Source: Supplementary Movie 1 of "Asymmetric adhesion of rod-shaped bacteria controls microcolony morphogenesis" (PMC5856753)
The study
The authors film Escherichia coli and Pseudomonas aeruginosa growing on surfaces, and use single-cell tracking, laser ablation, force microscopy and simulations to ask how cell elongation and adhesion to the substrate relate to the shape of small colonies (microcolonies).

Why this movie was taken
It is the basic recording of wild-type E. coli, used for tracking individual bacteria within a microcolony. The cells are confined between a glass coverslip and an agarose pad made with LB growth medium, and cultures were diluted to have one bacterium in the field of view. Single panel, phase contrast: bacteria look dark on a grey background; there is no fluorescent marker. The printed clock is in hours and minutes, from 00:00 to 03:56. The description says one image every 3 min, but 60 frames over this clock would mean about 4 min per frame, so the interval is unsure. Temperature is not stated for this movie (the setup was held at 34 or 28 °C). Scale bar 10 µm.

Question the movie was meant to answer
How do individual bacteria grow and move within a microcolony, and how does its overall shape change over time?

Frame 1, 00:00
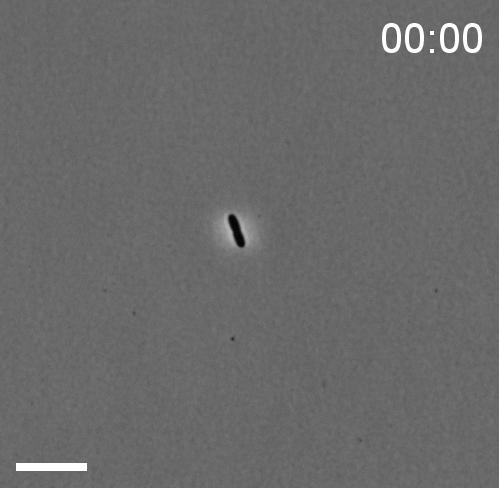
A single founder E. coli, pinned between glass and LB agarose, is about to seed a clone whose shape will be set by growth, division and adhesion. In this species, MreB-guided synthesis inserts new peptidoglycan along the side wall while turgor stretches it, so the rod lengthens at nearly constant width; FtsZ then directs a septum at midcell. The old poles stay largely inert, and the daughters start out end to end. Under the pad, each cell's elongation must push neighbours or slide against the substrate, and adhesins such as fimbriae can resist that sliding. The movie therefore tests how a one-dimensional growth process yields a two-dimensional colony: whether it stays a chain, buckles, aligns side by side or rounds up, and possibly whether cells eventually leave the single layer.

At the start the founder is alone, so no neighbour pushes on it. It is nearly 5 µm long and about 1 µm wide, with a slight waist near its middle, which suggests that septation has begun and that the cell is late in its cycle, probably carrying two segregated nucleoids, though phase contrast cannot show DNA or FtsZ. One frame cannot reveal whether it is already growing or still in lag, nor how firmly it adheres.

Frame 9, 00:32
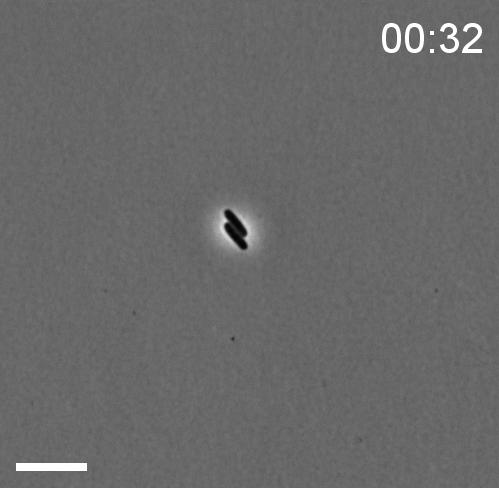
The founder completes its division, and the two daughters leave single file to lie side by side. It was not in lag: it lengthens from about 5.0 to 6.7 µm by 00:16 while the midcell waist deepens, as expected if the FtsZ-directed septal machinery is building the new poles. Combined cell length rises 1.8-fold in 32 min, to two rods of about 4.5 µm, a doubling time near 37 min.

The rearrangement starts abruptly. Still end to end at 00:16, the daughters have slipped past each other at their new poles by 00:20, then overlap further along their flanks as both rotate together. Before separation both outer poles slide outward, by about 1.0 and 0.6 µm. Afterwards they draw back slightly, and from 00:24 to 00:32 they hardly move although each daughter gains about 0.7 µm, so elongation goes almost wholly into overlap at the new poles. Old poles holding the glass would do this by making the pair buckle at the weak septal junction. On agar most E. coli sisters slide this way, but on a hyaluronic acid gel very few do, which points to the substrate (PMC2818839). Pad elasticity or cell–cell attraction could still contribute.

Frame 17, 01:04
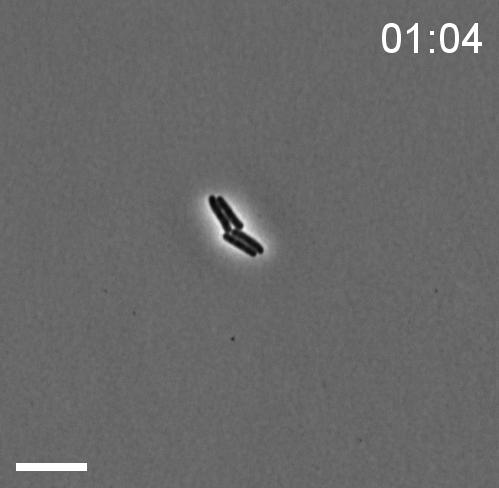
The clone reaches four cells and then folds at its fresh division sites, turning linear growth into a two-dimensional shape. The first two daughters keep sliding until they lie nearly flush, then divide almost together. One shows a midcell constriction by 00:44, its sister follows within about 8 min, and by 00:52 they have produced a two-by-two block. Near-equal size and age probably keep their cycles in step. Combined length rises 2.4-fold in 32 min, to about 22 µm, so growth is now clearly faster than before the first division and LB is not limiting.

Nearly straight at 00:52, the block then bends steadily: its two side-by-side pairs stand about 15° apart at 00:56, 20° at 01:00 and 24° at 01:04. Each pair joins cousins, while sisters meet across the hinge at their new poles. Growth compressing this weak junction against restrained outer ends probably buckles it, and the even pace suggests that elongation drives the hinge rather than one sudden release. Flanking cousins may keep sisters from slipping past each other as the founder's daughters did. Anchorage is not absolute: the colony still extends from about 6 to 11 µm, so outer poles do slide outward.

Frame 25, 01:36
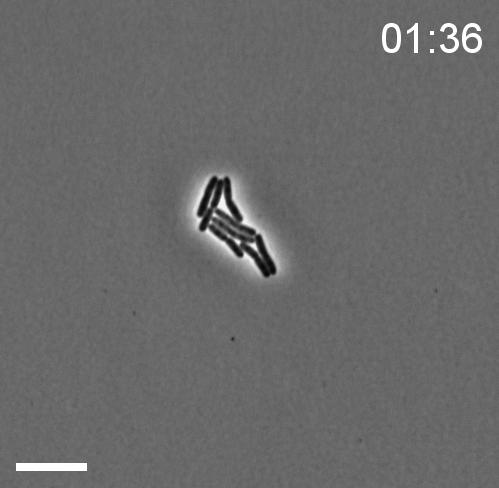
The clone reaches eight cells in a near-synchronous third division round by 01:16, then breaks its lengthening files into small side-by-side bundles. At the outer end of one pair, a newborn cell swings round its fresh junction and lies beside its sister by 01:20; another newborn slips alongside two cousins, making a central three-cell raft. Both shifts take minutes, much faster than growth, as if strain were released when septal joints gave way.

Growth between 01:24 and 01:36 then loads this arrangement. Rods bow, and wedge-shaped gaps open where poles stay together while flanks splay. Rods free to slide should relax and close ranks, so poles are probably held by adhesion or jammed neighbours. Still, the colony lengthens from about 11 to 16 µm.

Combined length rises roughly 2.4-fold, about the same pace as in the previous half hour, so the clone has settled at a doubling time near 25 min. At 01:36 two cells appear newly divided while others have not, so synchrony is loosening. The raft's pale interiors probably reflect phase shading, not lysis.

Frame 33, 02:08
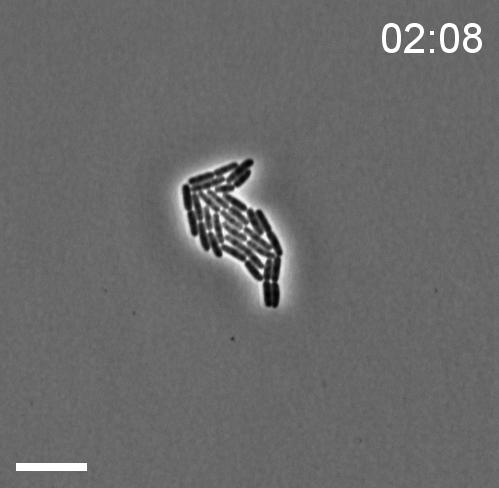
The clone goes through two more near-synchronous division rounds, passing from about 10 cells to 16 by 01:48 and roughly 30 by 02:08, and it now widens more than it lengthens. The first round relieves much of the bending stored in the bowed rods. The kinked upper rod divides by 01:40 and its outer daughter closes flush against two neighbours. By 01:48 the opposite wedge has also closed, and cells near it have joined the central raft, now about four abreast. Division probably puts a flexible joint where a stiff rod was being bent. At the far end one bowed rod divides too: its inner daughter hinges away from the file by 01:44 and lies along the body's flank by 01:56, becoming part of the width.

Growth from 01:48 to 01:56 is steadier, while the upper bundle keeps swinging round a sharp elbow. Despite the extra cells, the colony lengthens only from about 16 to 22 µm, while its width grows about 1.6-fold. That fits poles resisting outward sliding, though friction alone could contribute. The far pair divides again in the second round but stays in straight files, so buckling is not inevitable. The cells still appear to form one layer.

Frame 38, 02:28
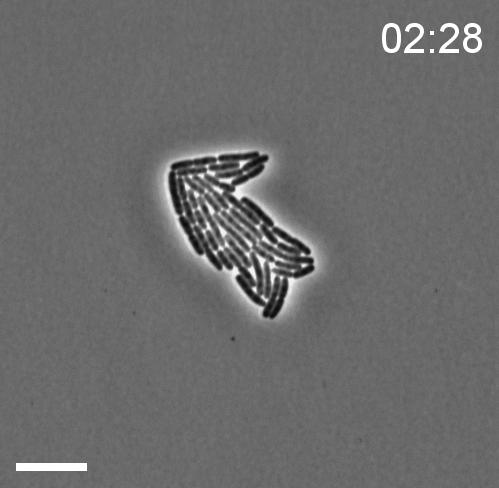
The clone's straight far tail now buckles, so its earlier straightness was only a delay, and the colony gains a broad, fan-like end. The tail tip moves outward by nearly 2 µm until 02:16, then stalls as the files fold. One inner cell parts from its flanking partner and swings from nearly upright to nearly crosswise by 02:24; it has apparently divided by 02:28. The growing central raft probably pushes that cell's near pole sideways while its far pole lags, held by adhesion, friction or its neighbours. Flank contact evidently cannot resist this torque. A triangular gap opens by 02:16, then largely fills as rods grow and close in, whereas the outer pair stays together and tilts as a unit.

At the opposite end, the elbow sharpens as its limbs lengthen, and its tip is pushed outward about 3–4 µm, so poles there still slide. Further divisions bring the clone to over 40 cells, about 25 µm long, still apparently in one layer.

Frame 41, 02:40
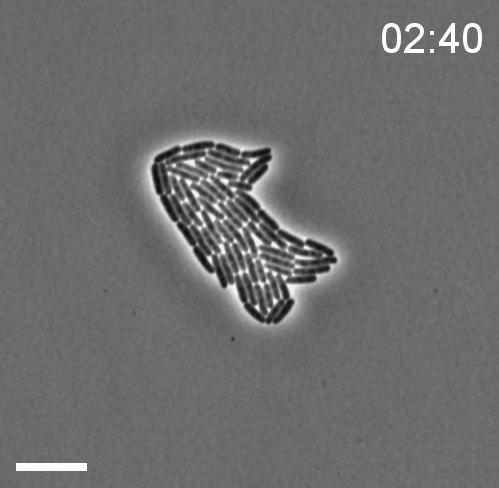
The clone passes through another near-synchronous division round, and fresh joints let its stiff files fold, so growth broadens both ends. Many long rods have become short sister pairs by 02:36, bringing the total to roughly 70.

In the upper limb, the outer file was straight at 02:28 but is bent at its cell junctions by 02:32 and arches further by 02:40. Its tip moves only about 1 µm, while the elbow moves outward by about 2 µm. Elongating cells behind a tip held by adhesion, friction or pressed neighbours would buckle the file this way. Inner cells fan beneath the arch, and one beside the cleft turns to fit against the main body, shrinking the gap.

At the tail, one lobe folds at its septal joints, its outer pair turning into a cap with little advance. The other lobe pushes out about 3 µm as four parallel files, so the earlier stall was local. Alignment persists in patches, still apparently in one layer.

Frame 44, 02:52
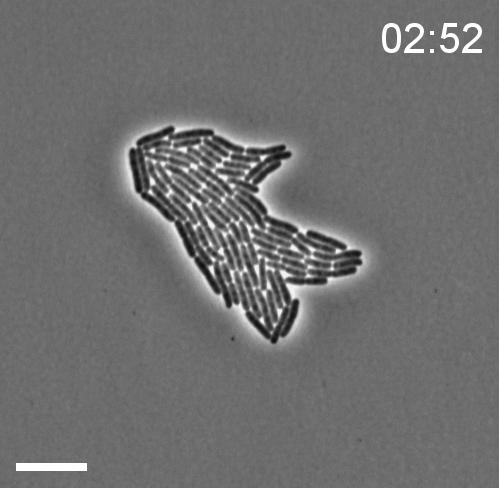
The clone is now mainly elongating between division rounds, and it expands almost equally along every axis. The outer pair at the elbow lengthens, its outer rod growing from about 4.5 to 6.3 µm in 12 min, a doubling in roughly 24 min that matches the colony's covered area, which doubles in about 26 min. The elbow and both tail lobes each move outward about 3–4 µm and the upper tip about 2.5 µm, so anchorage delays outward sliding but does not stop it. The colony's long spans increase roughly 1.2-fold, about what a single layer needs to hold this growth.

Strain breaks end-to-end contacts at the edge. In the right-hand tail lobe a rim rod's inner pole pops outward by 02:44, and near the elbow another rod's pole slips past its file neighbour by 02:48. The long outer flank, nearly straight at 02:40, kinks at a cell junction. Growing rods close the gap between the main body and this lobe, while the other lobe's cap pair pivots toward its lobe's axis as its tip advances again. By 02:52 some interior rods look newly divided, while many rim cells remain long.

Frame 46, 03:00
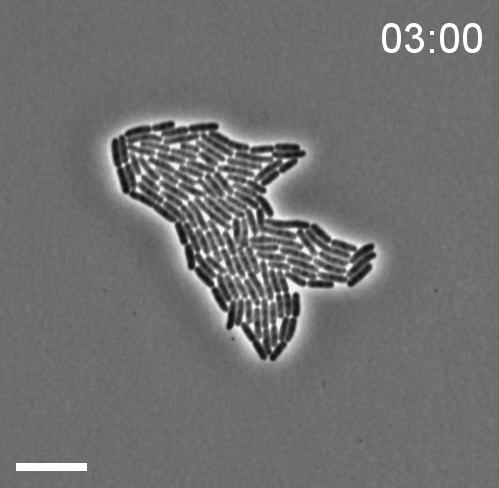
The clone is finishing another division round, and strain is again released at the new septal joints, now on the rim as well. The long outer pair at the elbow has lengthened from about 6 to nearly 8 µm and divided, so its growth remains close to the previous rate. Rods along the long flank have also divided, and the file steps at its junctions. The colony probably exceeds 100 cells.

At the right-hand tail lobe, the end cells of the parallel files tilt progressively together into an oblique stack about 40° off the files behind. They still advance about 2 µm, so this is partial buckling: rods rotate as a block while sliding outward against friction or adhesion. The other lobe's files turn along a common row of cell ends as its tip moves some 2.5 µm. Where the lobes meet the body, short rods now stand crosswise to their neighbours, probably wedged by converging growth. Long span rises about 1.1-fold, and no second layer is visible.

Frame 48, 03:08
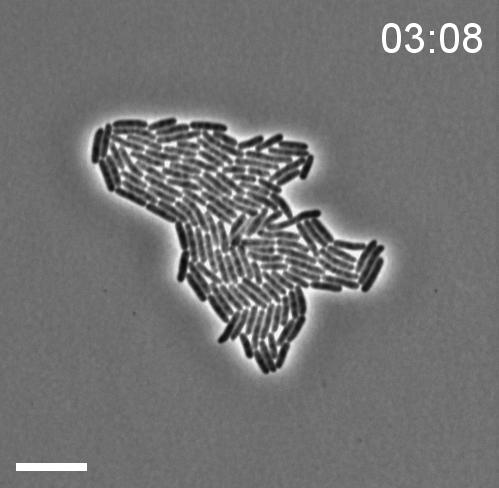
The clone is mostly elongating after its last division round, and the fresh septal joints now fold as zigzags instead of transmitting growth straight outward. In the lower tail lobe, two successive rows of rods tilt in opposite senses about their shared row of cell ends, making a herringbone, while the tip advances under 2 µm. At the elbow, the outer sister pairs, straight at 03:00, hinge at their division site as it moves outward about 3 µm. The other lobe's end stack rotates further but gains only about 1 µm. Folding redirects growth without stopping it: the covered area still rises about 24% in 8 min, as before, with length up 9% and width up 12%, so one layer is still holding nearly all the new cell length.

Rim rods, probably restrained at one pole, swing loose: one at the upper tip turns across it after 03:04, and others splay from the files. Where lobe meets body, the wedged crosswise rods rotate about 40° and a cleft-edge rod bends into an S, signs of strong compression. A dark spot at a wedged pole from 03:04 onward may be the first out-of-plane overlap.

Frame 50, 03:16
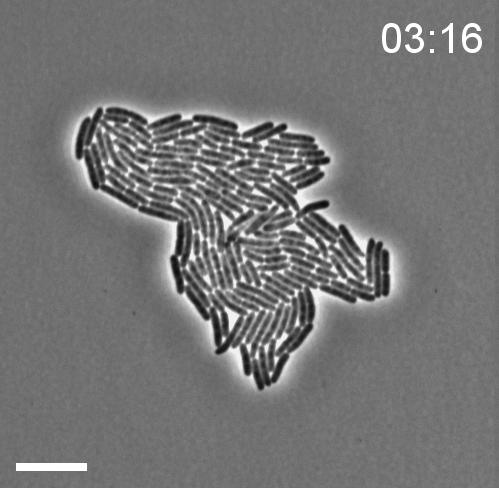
The clone keeps elongating into its next division round, and strain bends rods, breaks end-to-end contacts and swings cells into new alignments. The right-hand tail lobe gains barely 1 µm while its end stack rotates another 30° or so. A rim rod still reaches the stack at 03:12, but by 03:16 it has swung steeply away with its neighbours, partly filling the gap behind the stack. Growing files probably push against a stack held by adhesion or friction, so elongation becomes rotation.

Elsewhere outward sliding succeeds: the elbow, upper tip and lower tip each advance 2–3 µm. The rod across the upper tip turns back and apparently lies flush with its neighbours, so splaying can be transient. The S-bent cleft rod appears to divide near its bend, probably relieving stress there. Along the lower flank, rods pivot and open a triangular gap. The dark spot at the wedged pole persists but has not spread, so any overlap remains local.

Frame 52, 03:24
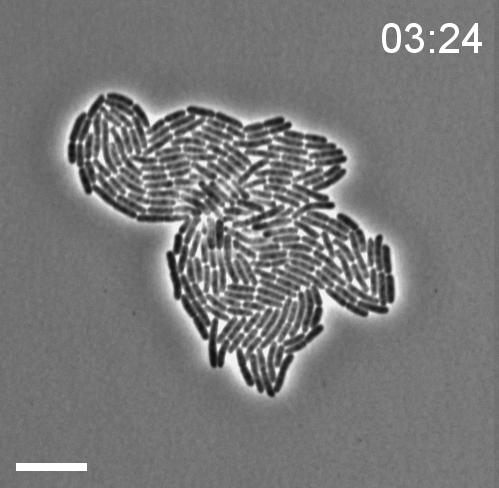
The clone now breaks out of its single layer: in the compressed zone where the tail lobes join the body, cells begin to overlap. By 03:20 a steep rod near the wedged poles has turned very dark beside a fresh gap, a dark patch crosses the rods at its body end, and another dark rod crosses pale neighbours toward the cleft. By 03:24 crossings lie on both sides of the joint, so the earlier dark spot was probably a precursor. The site is close to the colony's centre, about 6 µm from the nearest edge, and E. coli under agarose usually leave the plane near the centre (PMC4208374). Spreading slows as that work would predict: the covered area, which had grown 11–12% every 4 min, now gains 8–9%. Crowded interior rods, held by adhesion or friction, probably tilted and pushed up the pad; darkness alone cannot show which cell lies on top, and paleness more likely reflects tilt or defocus than lysis.

Sideways growth continues. Many rods have newly divided, and the upper tip advances about 2 µm, the lower tip and right-hand lobe about 1 µm. The elbow's upper rim folds into a rounded hook, deepening a notch beside it. The lower-flank triangular gap closes by 03:20, so it was transient.

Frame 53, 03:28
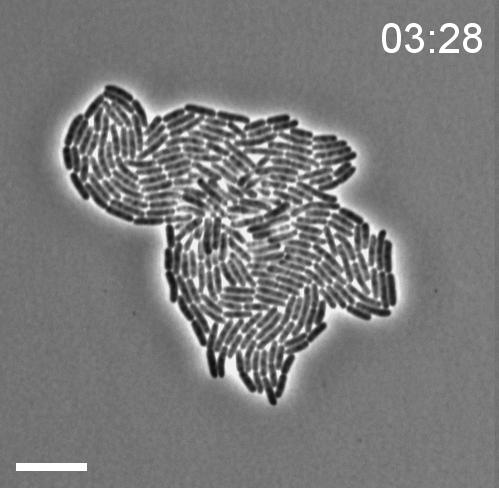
The clone keeps buckling out of its single layer, and overlap now spreads through the compressed joint between body and tail lobes. One of the paired steep rods near the wedged poles extends roughly 0.7 µm tailward, its dark pole crossing paler cells, while the darkest contrast shifts from its neighbour to it. Toward the cleft, dark rods end beside a newly opened gap while others cross pale, banded neighbours. Fresh dark patches appear farther into both body and tail. One oblique body rod now shows as two short pieces, one end dark: it has divided, or another cell crosses it. Cells lifted off the glass probably lose some substrate adhesion and can slide over others, relieving crowding.

Sideways spreading continues: the elbow, upper tip and lower tip each advance about 1 µm, the right-hand lobe barely. A long rim rod divides on the lower flank, and that file shifts outward and closes against the body, so vertical escape supplements edge expansion rather than replacing it.

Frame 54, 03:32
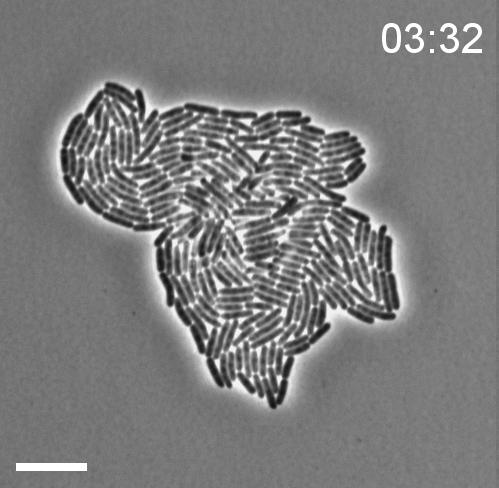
The clone keeps relieving crowding out of plane, and the overlapping cells in the compressed joint reorganise into a more ordered patch. Where two dark rods bordered a gap at 03:28, about half a dozen now lie flank to flank, with pale, banded neighbours on their tailward side. At about 25 min per doubling, cells lengthen only some 12% in 4 min, so mostly sliding and rotation made this raft; cells freed from the glass probably realign more easily, though which rods are in the second layer remains uncertain. Toward the cleft, a very dark rod now crosses its neighbours more steeply. A new dark spot at a rod end deeper in the body suggests a separate overlap site.

The rim still spreads. The lower flank bulges outward about 1 µm and its end rod tilts into the notch beneath the body. The upper tip advances similarly, but the elbow and other tips gain only about 0.5 µm. At the elbow's hook, a rim rod swings partly free, while a gap near the lower tip closes.

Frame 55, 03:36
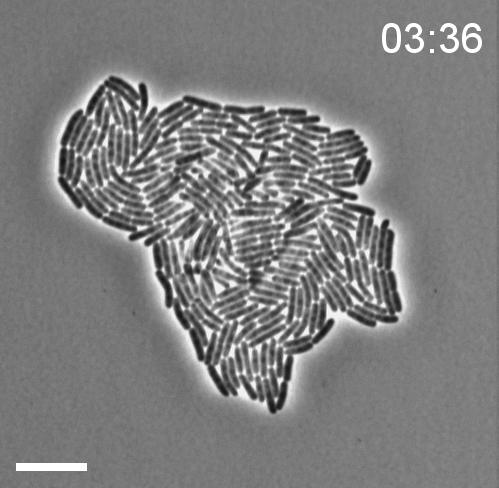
The clone keeps escaping its crowded monolayer, and the separate overlap site suspected deeper in the body is now convincing. The dark rod end seen there at 03:32 has become a dark rod nearly 4 µm long lying across paler neighbours. Growth could not add that length in 4 min, so a cell already partly lifted probably tipped up and slid flat over the layer, although darkness still cannot prove which cell is on top.

In the joint, the aligned raft grows more ordered and loses some contrast, while dark overlaps appear at its tailward edge and at the ends of the steep rods nearby. Near the cleft, the very dark rod fades slightly as others line up beside it, suggesting local realignment.

The rim still yields: the body's upper flank and the elbow's top advance about 1 µm, the other tips less. At the upper tip, an outer pair rotates some 20–25° across the end, and the rod in the notch swings outward, so spreading and layering continue together.

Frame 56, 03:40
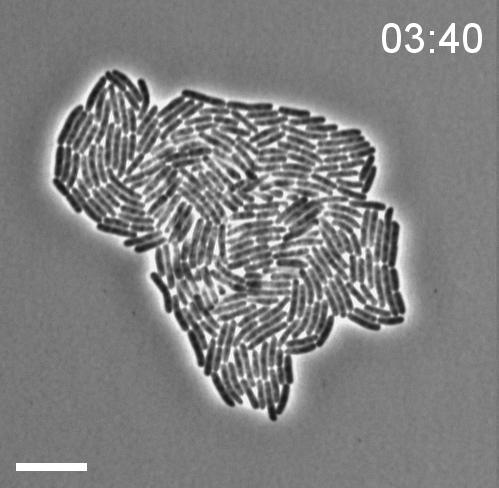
The clone keeps expanding both outward and upward, and its partly lifted cells are falling into small aligned groups. In the body, the steep rod beside the dark crossing cell is no longer recognisable. Nearly parallel rods now fill the gap beside it, and the crossing shrinks to a compact dark patch; the rod probably rotated into line, though it could have tipped upright. The dark rod deeper in the body now has a closely aligned neighbour. Near the cleft, dark oblique rods form a longer bundle across paler cells.

Overlap also moves: the steep rods near the wedged poles lose contrast while a new dark pair appears on their body side, so relief at one site probably shifts load to the next.

Most of the rim advances about 1 µm, the right-hand lobe only about half that. Length and width rise about 2–3% and the covered area about 7%, whereas a clone doubling every 25 min in one layer would need about 12% more area. If growth has not slowed, layering and closing gaps must absorb the difference.

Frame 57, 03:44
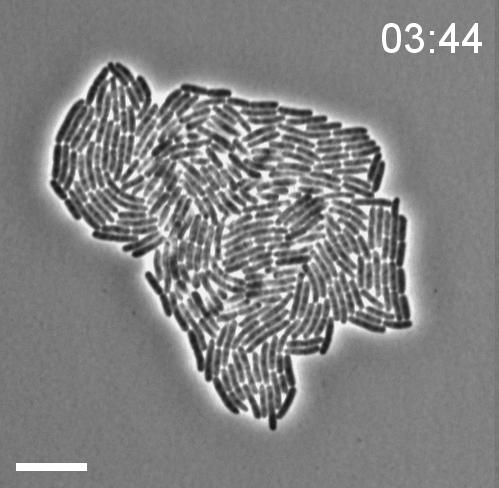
The clone keeps growing at its rim while crowding lifts more cells out of plane, now farther into the upper limb. A long rod on the upper flank lengthens by roughly 10% and divides into two slightly kinked sisters. Within measurement error that fits the earlier doubling time, so growth at the edge has not clearly slowed. The long spans rise only about 3–5%, again less than a single layer would need.

Part of that difference probably goes into overlap. Where two short dark ends lay in the body, longer dark rods now cross beside a fresh gap, and a blurred dark patch appears next to them in the upper limb, probably tilted or stacked cells. In the joint, a rod beneath the oblique bundle darkens beside an aligned neighbour, while the bundle itself stays coherent. The pale gap nearer the tail closes as rods settle into it.

The right-hand lobe, which had lagged, now advances over 1 µm, as do the upper and lower tips. A lone rod protrudes from the lower tip, so its pole can still slide outward.

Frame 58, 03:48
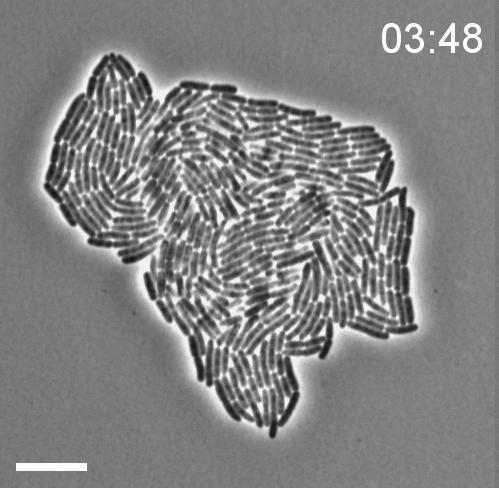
The clone is entering another division round, and its partly lifted bundle near the cleft, coherent until now, breaks up at fresh junctions. Several of its long rods now read as shorter pieces, and new dark crossings appear at its cleft end. Stress there is probably still forcing cells over one another as the bundle's rods divide. Nearer the tail, the dark pair gives way to a larger cluster of short oblique rods beside pale, blurred neighbours, so overlap spreads there too. The dark patch in the upper limb persists but becomes more compact.

The cleft-edge rod capping the right-hand lobe lengthens from about 5.3 to 6 µm, in line with the earlier growth rate, and hinges near its middle, probably at a new septum. Its outer half swings outward some 25–30°, probably pushed by the lobe's growing files.

The rim advances about 1 µm nearly everywhere, and neighbours begin to catch up with the rod protruding at the lower tip. Long spans rise only 3–5%, so layering probably still absorbs some growth.

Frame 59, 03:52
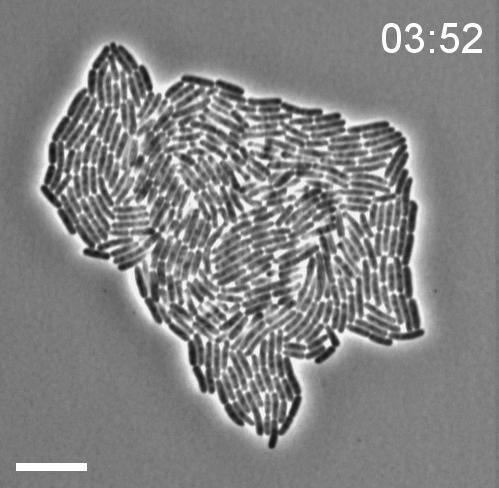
The clone heals its oldest notch while its crowded centre keeps lifting. At the cleft, the outer half of the hinged cap rod now lies with the right-hand lobe's outer rods and nearly meets the tilted pair at the end of the upper flank, making an almost continuous rim. That end has moved outward by about 2 µm while the lobe beside it gained only about 0.5 µm, so converging growth probably pushed the rods together and flank contact aligned them.

Inside, the fragmented bundle rebuilds into a dark crosshatch at its cleft end, where rods cross steeper neighbours. Nearer the tail, the dark cluster relaxes into longer, aligned rods. Beside the central raft, a short rod end that has kept its place since about 03:44 now stands isolated as a small round profile as the gap around it widens. It may be a cell tipped upright and seen end-on, or only a short piece of an overlapped rod.

The upper and lower tips advance about 1.5 µm each and the covered area grows nearly 10%, its best step for some time but still short of the 12% that one layer would need. The healed cleft may supply part of that gain, so layering probably still absorbs some growth.

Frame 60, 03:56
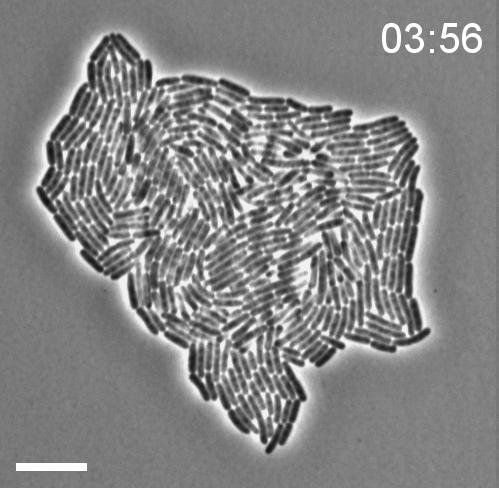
The clone keeps growing to the end of the movie, spreading at its edge while crowding forces cells over one another at several separate sites. Below the upper flank, a gap opens with short dark rods pointing into it, beside pale rods crossed by a blurred steep one; neighbours probably parted as some cells were lifted. Inside the lower-flank notch, the ends of four parallel rods now carry a row of dark crossings, probably a cell sliding over them. Between there and the upper tip, a sharp dark rod nearly 4 µm long appears within 4 min, too fast for growth, so it probably lay down flat or slid over the layer. The small round profile persists, but its identity remains open.

The rim still heals as it advances about 1 µm: the lower-flank notch narrows and the protruding tip rod gains flanking neighbours. Long spans rise only 2–3%. Thus one rod has become a broad, lobed mosaic about 63 µm long, locally aligned and probably partly two-layered.

